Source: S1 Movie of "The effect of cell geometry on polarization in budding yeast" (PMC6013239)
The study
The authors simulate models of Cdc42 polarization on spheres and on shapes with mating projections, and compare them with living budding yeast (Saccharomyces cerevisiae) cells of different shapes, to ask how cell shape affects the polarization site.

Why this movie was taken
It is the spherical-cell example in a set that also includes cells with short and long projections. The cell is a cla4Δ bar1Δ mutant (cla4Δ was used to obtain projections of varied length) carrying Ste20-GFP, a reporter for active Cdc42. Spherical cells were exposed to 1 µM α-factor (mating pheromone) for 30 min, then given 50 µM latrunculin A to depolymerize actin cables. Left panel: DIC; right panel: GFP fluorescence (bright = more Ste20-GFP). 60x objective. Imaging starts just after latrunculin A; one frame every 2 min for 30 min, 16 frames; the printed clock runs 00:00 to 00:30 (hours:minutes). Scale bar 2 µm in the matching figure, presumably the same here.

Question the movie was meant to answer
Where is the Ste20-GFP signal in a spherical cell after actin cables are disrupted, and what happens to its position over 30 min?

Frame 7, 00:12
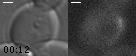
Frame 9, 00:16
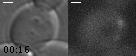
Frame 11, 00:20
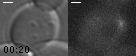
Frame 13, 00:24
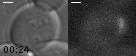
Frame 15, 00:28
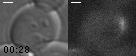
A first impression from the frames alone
The active Cdc42 domain almost dissolves without actin cables, then rebuilds at the same site. Seen: Ste20-GFP fades from 00:12 to a barely visible band at 00:18, becomes compact again at 00:20, and is strong by 00:24-00:30, with no lasting rival elsewhere in this plane. The background asks only where the signal goes, not whether it fluctuates. Known: bleaching alone cannot reverse, and latrunculin-treated yeast can disassemble and reassemble polarity clusters. In a nearly featureless sphere, a nearly lost winner should let a new site compete, so returning to the same place implies memory. Inference: the memory could be residual Cdc42-GTP, locally retained receptor/Gβγ-Far1-Cdc24, a cortical landmark or a septin/lipid trace. Because cla4Δ removes one proposed negative-feedback kinase acting on Cdc24, the dip would need another brake, such as GAPs. Focus or out-of-plane movement is the main rival.

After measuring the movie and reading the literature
Yeast polarity cap nearly vanishes, then regrows
After a drug meant to break down actin, the patch marking a round yeast cell's front faded to a faint remnant at 18 minutes and then regrew there; one of the two other filmed cells showed a similar dip and return, while the third moved its patch elsewhere.

What cannot be tested comes first: these movies have one plane, no actin or upstream marker, no undrugged cell and no Cla4-positive cell. The cause of the dip and any memory are therefore open.

What is seen is firm. A yeast cell facing pheromone gathers active Cdc42, reported by Ste20-GFP, into a cap. In this round cell the cap begins as an arc of about 85 degrees, fades from the first minutes, and at 00:18 its peak above cytoplasm is 24 grey levels, down from 90; by 00:30 it is 84. Its share of the cell's fluorescence goes from 0.47-0.50 to 0.31 and back to 0.43, which bleaching cannot do. The cap blurs slightly near the minimum, so focus may contribute, but the left cell edge stays equally soft while the cap recovers.

Two corrections narrow the first reading. The cap is never entirely gone: at its weakest it is still brighter than any stretch of control rim. And it regrows only in the lower part of its old arc, about 25 degrees from the old centre.

Does it repeat? In 2 of 3 filmed cells. The long-projection tip falls from 58.6 to 39.6 and climbs to 71.7 at the same tip. The short-projection cell does not repeat it: its cap is handed to a new place while the sum of both sites barely dips.

My explanation, at about even odds, is partial disassembly after latrunculin and regrowth from the remnant. During rebuilding the cap gains about what the rest of the cell loses. Against it, signal lost during the fade does not reappear elsewhere in the cell, and a remnant is clear in only one of the two returning cells. A dedicated memory is unnecessary for the round cell but not excluded. Transient drug action is the main rival: actin loss was presumed, the dose is a quarter of that used elsewhere, and the round cell widens as its cap returns. That widening is seen in one of three cells, and polarized growth without F-actin is documented.

The source paper compares 0 and 30 minutes and describes the cap as staying in place throughout; no passage I read reports the dip. Its model supplements hold only equations. Serial assembly and disassembly of clusters in latrunculin is already known (PMC4728132). What is left is a measured instance in pheromone-arrested, CLA4-deleted cells, and a caution that a 'stable' endpoint can hide near-loss and re-formation.

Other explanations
1) Transient or incomplete drug action, or actin recovery (about 25%; can coexist). For: 50 uM here versus 200 uM in PMC4728132 and PMC2440520; actin loss only 'presumably'; S1 width along the cap axis flat to 00:16, then +1.9 px by 00:30 as the cap returns. Against: actin not imaged; polarized growth can occur without F-actin; neighbours to the right also shift, S2 is confounded by drift and rotation, S3 tip shows no clear elongation, so widening is seen in 1 of 3 cells.
2) Focus or out-of-plane movement as the main cause (about 12%). For: mild blur near the dip and unbalanced loss during the fade. Against: steady DIC contrast; wide-sector share also dips; the left GFP edge does not resharpen when the cap recovers; S3 dips at a different time while its body fades smoothly.
3) Separate local memory such as receptor/Gbeta-gamma-Far1-Cdc24, septin or landmark (about 10%). For: S1 and S3 return, S3 without a clear remnant; its tip shape is another possible cue. Against: S2 relocates; paper scores 46% of spheres stable. Untested.
4) Cla4-independent delayed negative feedback (about 3% as sole cause). One dip per cell; Cla4-positive cells were not filmed. Untested.
5) Bleaching or display scaling alone: rejected by the rebound and steady background.

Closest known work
Nearest: PMC4728132 (eLife 2015; opened by keyword passages). It states that in latrunculin-treated budding yeast, polarity clusters serially assemble and disassemble, sometimes relocating, citing Howell 2012, Okada 2013, Wedlich-Soldner 2004 and Wu 2013 (not opened), and discusses negative feedback through Cdc24 phosphorylation. Same: species, drug, loss and return or relocation. Differs and left as new: a pheromone-arrested cla4-deleted cell with Ste20-GFP, and a measured near-loss and regrowth hidden by endpoint scoring. PMC5106388 (opened): in fission yeast LatA disperses active Cdc42 through Sty1; on Sty1 inhibition (in cells with Sty1 switched on without the drug) it returns to tips before actin, suggesting retained landmarks. Differs in species; it says LatA does not activate Hog1 in budding yeast. PMC2440520 (opened by passages): polarized growth without F-actin on quiescence exit. PMC10569529 (opened by passages): simulations of pheromone-stage assembly and disassembly through receptor-Far1 feedback. PMC9027094 (opened by passages) and PMC4063767 (opened, no match): nothing on latrunculin found.

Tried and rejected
My earlier statement that decay then rebuilding occurs in all three cells is narrowed: summing S2's old and new sites shows a handover, with at most about a 10% dip. A balanced exchange of signal between cap and cytoplasm across the whole movie is not supported; it fits only the rebuilding phase. Rival second site in S1: a faint lower-right spot at 00:12 and 00:16 scarcely exceeds normal rim variation. Growth as proof of actin recovery: widening in S1 only (that run crashed on its final patch, after the values used). Edge fit in a check hit its 2.5 px limit and was not used. Fission-yeast-like stress kinase cause: argued against for budding yeast by PMC5106388. Irazoqui's partial-depolymerization paper was not returned by search, so it is not used.

